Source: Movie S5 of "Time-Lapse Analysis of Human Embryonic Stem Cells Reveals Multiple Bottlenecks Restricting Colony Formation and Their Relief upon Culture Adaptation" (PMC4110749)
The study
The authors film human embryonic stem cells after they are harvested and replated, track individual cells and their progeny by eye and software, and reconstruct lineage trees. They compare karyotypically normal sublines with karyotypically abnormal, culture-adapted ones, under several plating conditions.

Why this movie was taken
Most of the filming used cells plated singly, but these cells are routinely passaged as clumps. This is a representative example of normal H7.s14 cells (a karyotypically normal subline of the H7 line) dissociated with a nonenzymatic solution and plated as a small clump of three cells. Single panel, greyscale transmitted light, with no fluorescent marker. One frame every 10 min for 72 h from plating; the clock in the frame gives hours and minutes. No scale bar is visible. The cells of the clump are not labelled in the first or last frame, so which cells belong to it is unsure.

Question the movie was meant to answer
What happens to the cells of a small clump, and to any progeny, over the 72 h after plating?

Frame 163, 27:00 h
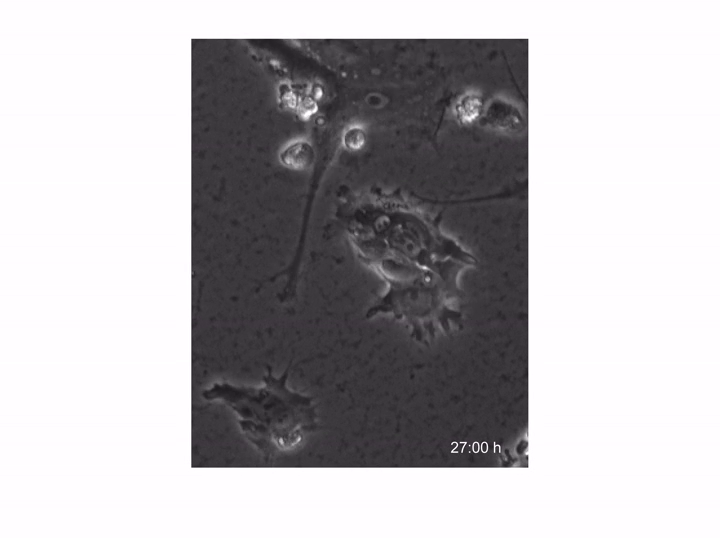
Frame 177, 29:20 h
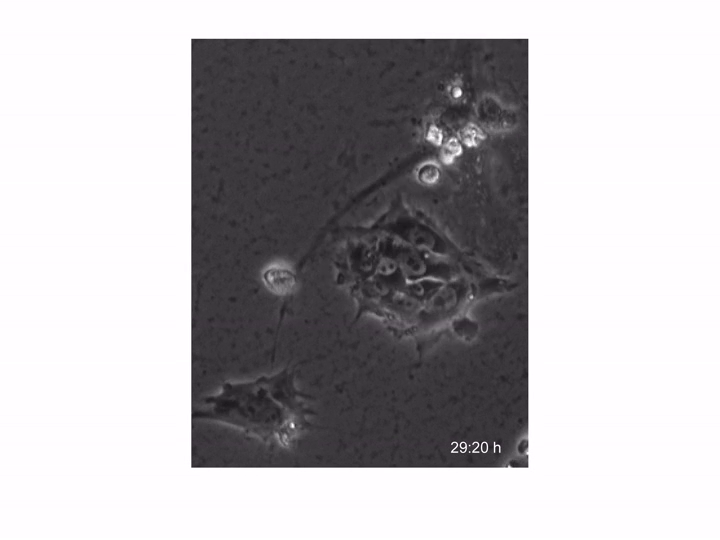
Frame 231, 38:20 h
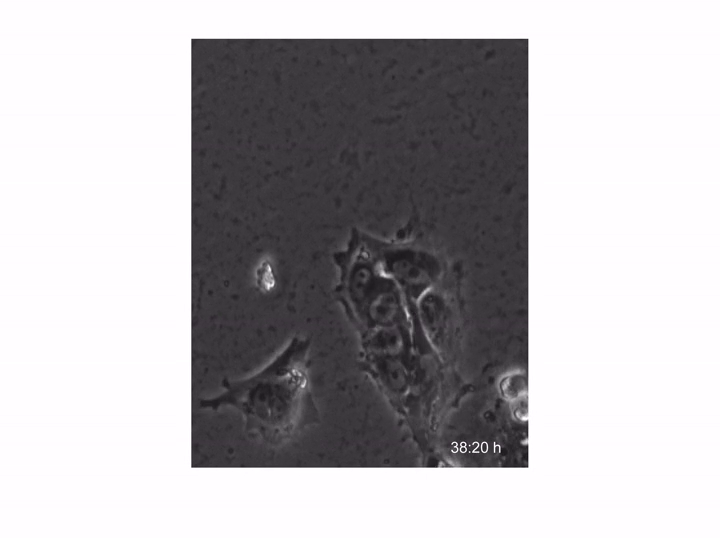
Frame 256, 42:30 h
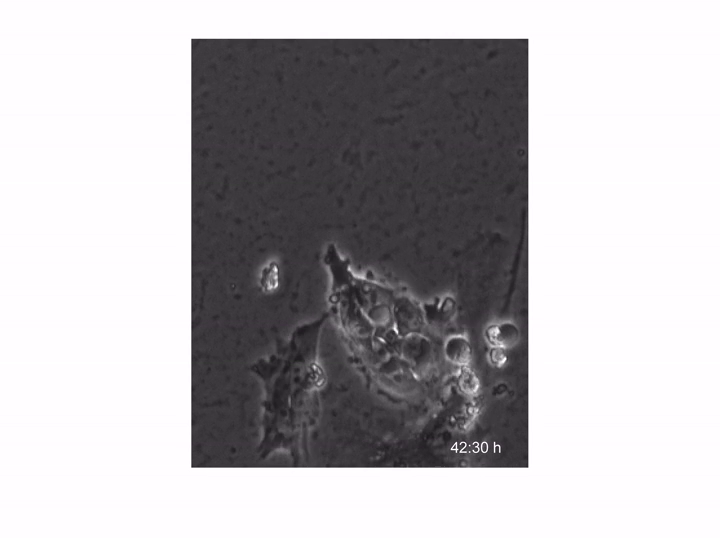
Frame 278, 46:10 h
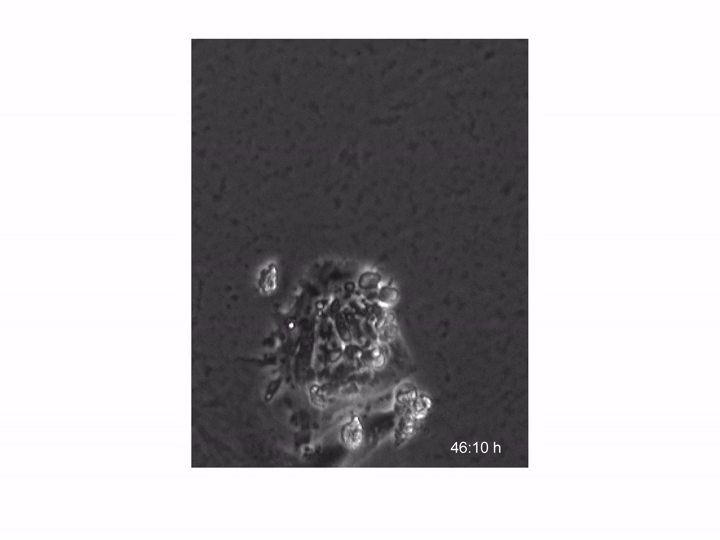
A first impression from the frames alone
One thin, fibroblast-like cell collects, carries, re-sorts and drops dead cells for about two days. Seen: separate bright bodies become one cluster as the thin cell withdraws (28:40-29:20). The cluster moves with it around the colony (43:10-54:10) and away upward (62:50-67:50), and one body is left behind and stays almost still once the cell has gone (67:50-69:50). Inference: the bodies are attached to this cell and not drifting. If so, a probably differentiated cell in a stem cell culture acts as a mobile collector of corpses. The bodies stay bright and separate for many hours, so this looks more like surface carriage than rapid engulfment. Passive stickiness is the main alternative.

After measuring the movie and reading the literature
A wandering flat cell gathers and drops corpses
In one film of a stem cell culture, a large flat migrating cell, probably a leftover feeder fibroblast, picked up all four apparently dead bodies that lay free in its path, towed them beside a growing colony, dropped some, and probably picked one up again 19 hours later.

This is one carrier in one movie. No lineage marker, death dye or bead control exists, so identity, recognition and engulfment are untested.

A three-cell clump of human embryonic stem cells grows into a colony. At about 23:30 a very large, thin, elongated cell enters from the left already bearing some four or five bright bodies. The first reader's cluster was therefore enlarged in view, not formed there.

Seen. In the first continuous sweep, 4 of 4 free resident bodies were taken. Body R had moved 1.7 px in 14 h before contact, then 13 px/h. Body A, still within about 10 px for some 18 h, was carried about 60 um in under 6 h. A travelled in the load's direction in 10 of 10 half-hour intervals while its distance from the load fell from 74 to 33 px; two darker bodies left their sites as well. Three of three freely dropped bodies (B, W, Z) then stayed nearly in place. B lay for 19 h at 0.7 px/h and moved again at 23 px/h when a flat cell's edge advanced on it. That re-pick-up is a single event and assumes the same cell returned. Corpses on the colony's left flank joined the load at 60:00-62:30.

Against a tidy collector: a body held by the lower-left stem cells stayed with them when the thin process reached them, W was not retrieved, and about three bodies left on the colony's right flank were not taken back. Stem cells hold bodies too, so adhesion is not unique to the carrier.

Inferred. The first reader proposed a differentiated stem cell. The Methods favour a leftover mouse feeder fibroblast, since clumps came from colonies on MEFs with no sort mentioned. Passive stickiness with ordinary rearward surface flow explains what is seen at least as well as corpse recognition. Phase-dark round bodies inside the cell after 30:10 hint at uptake but prove nothing.

Controls. In mmc2, without such a carrier, 10 of 15 bright objects ended within 8.5 px in 32 h. None of five other movies shows a carrier, but none repeats the clump protocol.

The paper counts deaths and, in the text, Fig 5 and supplement passages examined, does not mention this. The nearest known work that I opened shows stationary astrocytes gathering and later engulfing corpses. What is left is towing by a migrating cell, with drops and one probable retrieval: a vivid case of a known kind, useful as a warning that corpses in unsorted feeder-derived cultures need not mark where cells died.

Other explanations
1. Drift, flow or stage shift: against, because bodies start and stop one by one while R, B and W stay within 1.7-14 px net for 9-19 h. About 0.02.
2. Passive stickiness of any particle to a moving cell: not excluded. For: all 4 free bodies are taken whatever their look; bodies stay separate for hours; stem cells hold bodies too. Against: gathering toward the load (A-load distance 74 to 33 px), though ordinary rearward surface flow would also do this. About 0.55. Bead test not possible.
3. Corpse recognition with slow engulfment: for, gathering and some phase-dark round bodies appearing within the spread cell at about 30:10-33:10, which could equally be vacuoles or the dark body it took; against, bright bodies stay distinct. About 0.4, partly overlapping with 2.
4. Differentiated hESC derivative rather than feeder: about 0.2.
5. Two or more similar flat cells taken for one: about 0.3, because of exits from the field; the first sweep (24:00-30:30) is continuous and does not depend on this, but the re-pick-up of B does.
6. Bodies are living rounded cells: about 0.05 for those round and unspread for 9-19 h; no death dye.

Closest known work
PMC3312890 (opened by search passages), nearest: in time-lapse, astrocytes adhere to dead cells and debris, gather them toward the cell body and later engulf them; many were still only attached at day 1. Same: a non-professional phagocyte collecting whole corpses with long attachment. Differs: those astrocytes did not migrate; engulfment was proven by confocal and TEM. Left as new: towing by a migrating cell, with dropping and one probable re-pick-up.
PMC5712531 (abstract only): fibroblasts, endothelial and epithelial cells have long been known to engulf apoptotic cells; no towing in the abstract.
PMC3728300 (abstract only): attraction, tethering and phagocytosis steps; CD14 confers tethering on non-myeloid cells.
PMC10349065 (abstract only): stromal cells as non-professional phagocytes.
PMC8085119 (abstract only): mouse blastomeres eliminate apoptotic neighbours; no migrating carrier.
PMC8828260 (abstract only): feeder-derived reads in human pluripotent samples, supporting feeder carry-over in general.
Rearward transport of particles on fibroblast surfaces: established knowledge, not checked here.

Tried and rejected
First template tracker failed for body B (locked on bare substrate) and jumped for A and R during pick-up. The second tracker slipped to the colony edge for A before frame 123, so A's early stillness rests on the first tracker alone. R's tracked steps during pick-up are approximate because bodies merge. A tracker-free brightness test at fixed sites agrees for B, R and W, but is ambiguous for A before pick-up, whose brightness varies (98-239). Whole-region correlation gave inconsistent drift, so only empty patches were used. In mmc3, 23 linked bright objects ended 4-41 px from their start; living cells and dead bodies were mixed and it was not used as a control. Tests for engulfment, recognition or beads are impossible in these images. Dependence on the same cell across exits could not be tested.

